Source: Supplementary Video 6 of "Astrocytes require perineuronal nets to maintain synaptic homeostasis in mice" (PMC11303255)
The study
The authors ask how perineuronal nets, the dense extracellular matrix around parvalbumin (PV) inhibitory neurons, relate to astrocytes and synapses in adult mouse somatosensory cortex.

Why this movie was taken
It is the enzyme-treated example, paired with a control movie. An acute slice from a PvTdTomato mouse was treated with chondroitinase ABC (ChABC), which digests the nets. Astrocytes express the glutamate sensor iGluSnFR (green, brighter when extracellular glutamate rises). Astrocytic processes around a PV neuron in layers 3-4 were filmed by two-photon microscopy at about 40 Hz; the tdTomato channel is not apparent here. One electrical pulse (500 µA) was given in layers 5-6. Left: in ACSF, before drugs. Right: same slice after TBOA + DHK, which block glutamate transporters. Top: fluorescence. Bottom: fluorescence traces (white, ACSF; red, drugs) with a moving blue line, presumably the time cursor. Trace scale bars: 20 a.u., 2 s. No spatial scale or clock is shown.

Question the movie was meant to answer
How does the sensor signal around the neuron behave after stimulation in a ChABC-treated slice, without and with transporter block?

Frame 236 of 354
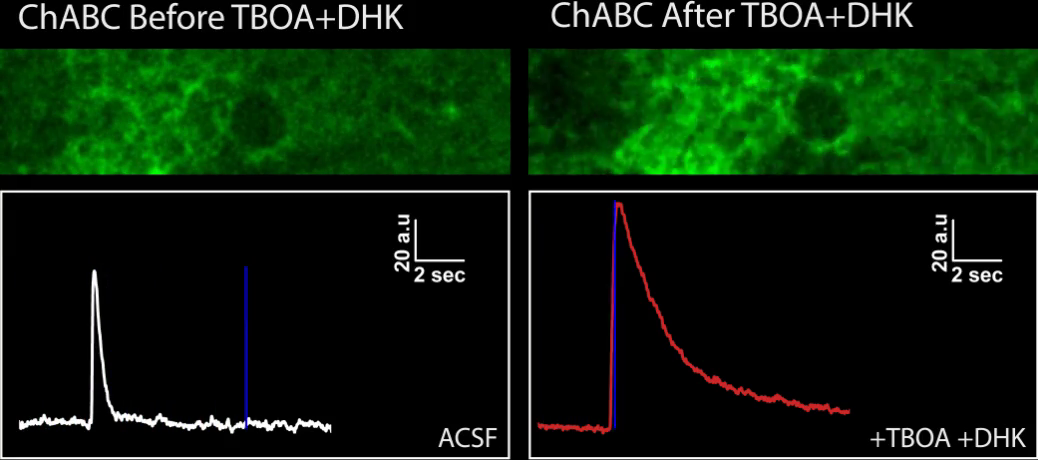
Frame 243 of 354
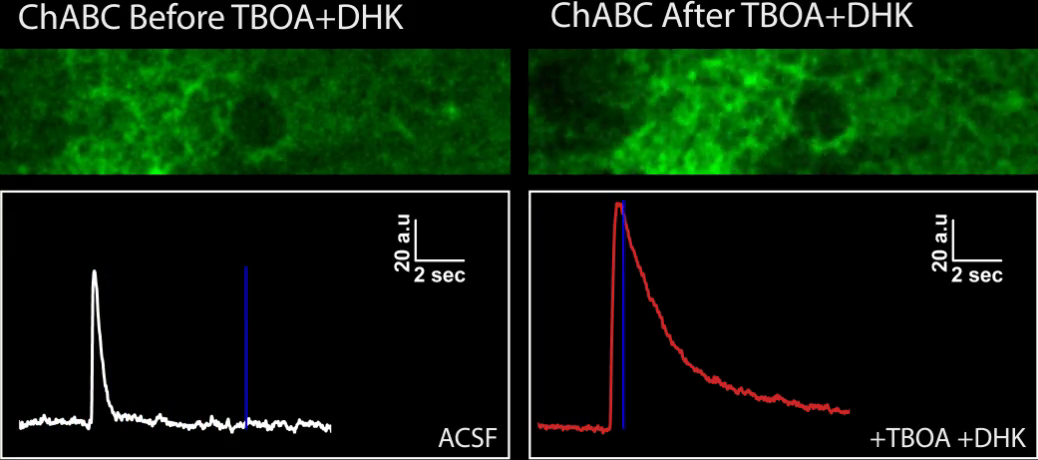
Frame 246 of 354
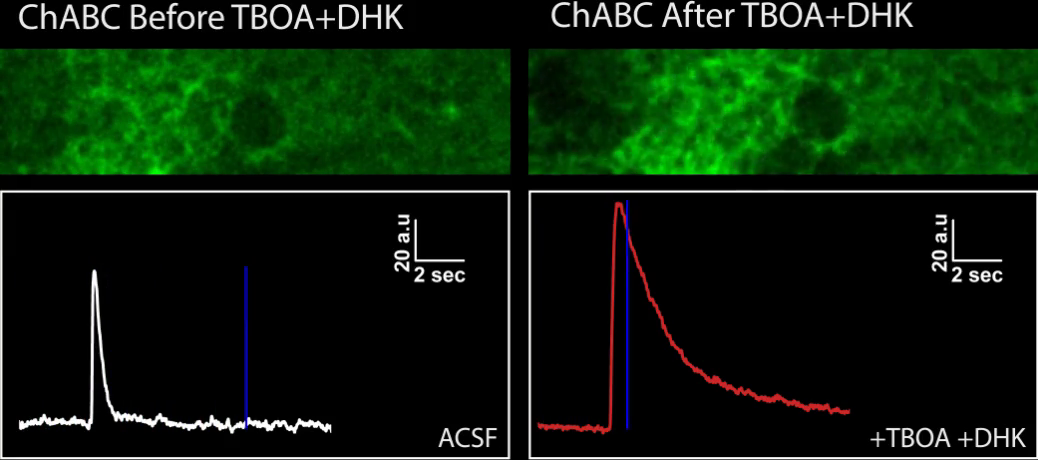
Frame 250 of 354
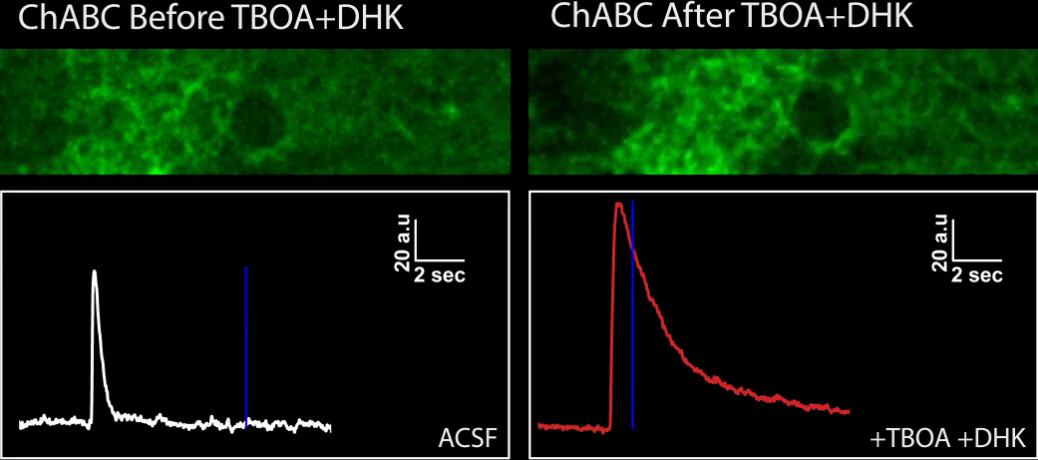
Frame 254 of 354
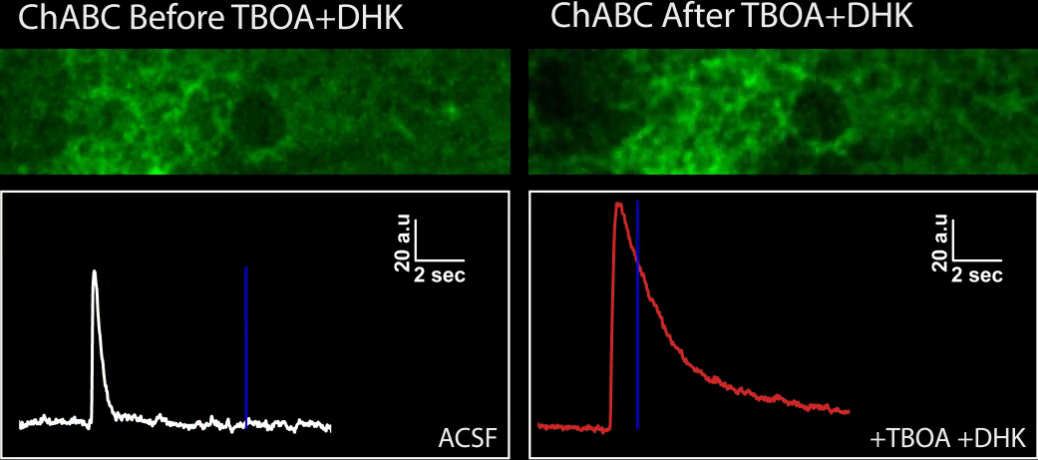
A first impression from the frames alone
The apparent effect of net digestion shows up mainly once transporters are blocked, and in an unexpected direction. With uptake intact, this ChABC slice halves its iGluSnFR signal in about 0.25-0.3 s, close to the roughly 0.24 s read from the control plot. With TBOA + DHK the slices part: here half is lost in about 1.6 s and the plot reaches 10% only near 7 s, against about 1.1 s and 2.2 s in the control. If real, net digestion leaves fast uptake nearly unchanged but slows the backup route (diffusion plus residual transport) or prolongs release when uptake fails. Removing a diffusion barrier would, if anything, be expected to speed escape, so prolonged network firing after loss of PV inhibition, a larger activated volume, or a deeper drug block (ChABC could improve drug access) are the main inferred alternatives. Only one slice of each is available.

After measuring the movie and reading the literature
Slower glutamate-signal fade with uptake blocked, enzyme slice
With glutamate uptake blocked, the sensor signal faded more slowly in the one brain slice filmed with digested perineuronal nets than in the one untreated slice; the paper prints this without measuring the decay, and one slice of each kind cannot show that losing the nets was the cause.

There is one enzyme-treated slice and one control slice, so the tests that would name a cause (replicate decays, matched drug block, blocked glutamate receptors, a field recording) cannot be run here. What follows separates what is seen from what is guessed.

Seen: while uptake works, the two slices clear glutamate signal alike, losing half in 0.29 and 0.24 s and reaching 10% at 0.65 s. With transporters blocked they part: half in 1.67 versus 1.14 s, 10% in 7.4 versus 2.2 s. The image pixels, read independently of the plot, give the same order, 20 versus 14 frames to half and 113 versus 35 to 10%. Scale bars match and saturation is negligible. The early fall is not slower in the treated slice; the difference comes later, as control clearance accelerates and the treated signal slows into a tail.

Two cautions. The cursor falls out of step with the images after the pulse in all four panels. The end of the tail depends on automatic baseline correction, and raw pixels show drift and a late hump that the plots barely show.

The slices were not matched: the treated one responded 1.77 times more strongly before drugs. I first favoured a larger glutamate load. A direct check went against that: begun from the control's peak level, the treated signal still falls more slowly at all eight levels tested. Load alone is therefore not enough.

What remains, all inferred, is longer or wider release, or a deeper block of transporters in that slice. Methods list no receptor blockers for imaging and a 10 ms pulse, and in barrel cortex more pulses lengthen decay under the same drugs. Wash-in lasted only 5-7 minutes, so the control may have been less fully blocked. Against greater release, the paper's patch recordings show smaller evoked transporter currents after digestion. A direct matrix effect survives the matching test but is weakly supported: the slowing fills the field rather than only the net-bearing rim, and puff-evoked current decay is unchanged, though with uptake working. Extra slowness beside the soma is confounded by slight motion.

The paper prints these traces in Fig. 6p but analyses only peak change. What is new is only the decay measurement. Decays from the 8 control and 11 treated recordings behind Fig. 6q would settle whether it repeats.

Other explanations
1. Matrix digestion itself slows escape or residual clearance (about 15%). For: it is the labelled difference; the slowing survives level matching; the soma's left edge is slowest. Against: n=1 vs 1; field-wide, though ChABC also digests diffuse matrix; in 4-MU-fed rats extracellular volume fraction rose from 0.20 to 0.27 with tortuosity not significantly changed, which predicts dilution rather than a longer tail; puffed-glutamate transporter current decay unchanged (P=0.16, n=15 vs 11 cells), though measured with uptake working.
2. Chance spread between slices with no single cause (about 15%). For: control peak changes alone range from roughly 110 to 400% across 8 recordings (Fig. 6q). Against: the gap in time to 10% is large; spread in decay is not published.
3. Artefact of baseline correction, focus or edited timing (about 5%). For: cursor mismatch, drift and hump. Against: the same mismatch in both movies, and pixels keep the order.
Larger load alone with identical clearance: rejected at matched level.

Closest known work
Nearest: PMC11303255 (source, opened): same traces in Fig. 6p, decay unmeasured. What is left as new is only the measurement of that decay and the matched-level comparison, in 1 slice each.
PMC6451009 (opened at search passages): same cortical region and astrocytic sensor; DHK+TBOA slows decay and more pulses lengthen it; no net digestion, receptors blocked.
PMC9915772 (preprint, opened at search passages): puff-current decay 363 vs 427 ms, not significant; no iGluSnFR match.
PMC11841756 (opened at search passages): 4-MU matrix disruption enlarges extracellular volume, tortuosity not significantly changed; different treatment, no glutamate kinetics.
PMC7255799 (abstract and one passage): iGluSnFR time courses vary widely with conditions; no matrix test.

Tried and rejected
Larger starting load with the same clearance, my first explanation: rejected; at matched level ChABC still falls more slowly at 8 of 8 levels.
Saturated display: rejected.
Different scale bars: rejected, identical.
Tail only in the drawn plot: rejected, pixels agree in order.
Times from the cursor: rejected.
Effect confined to the soma rim: rejected for the main slowing; extra slowing beside the soma unsettled because of motion.
Top-edge half-times run about 0.1 s long; mid-line values used.
Zero-frame bands in the control half-decay map come from the dropout frame and were ignored.

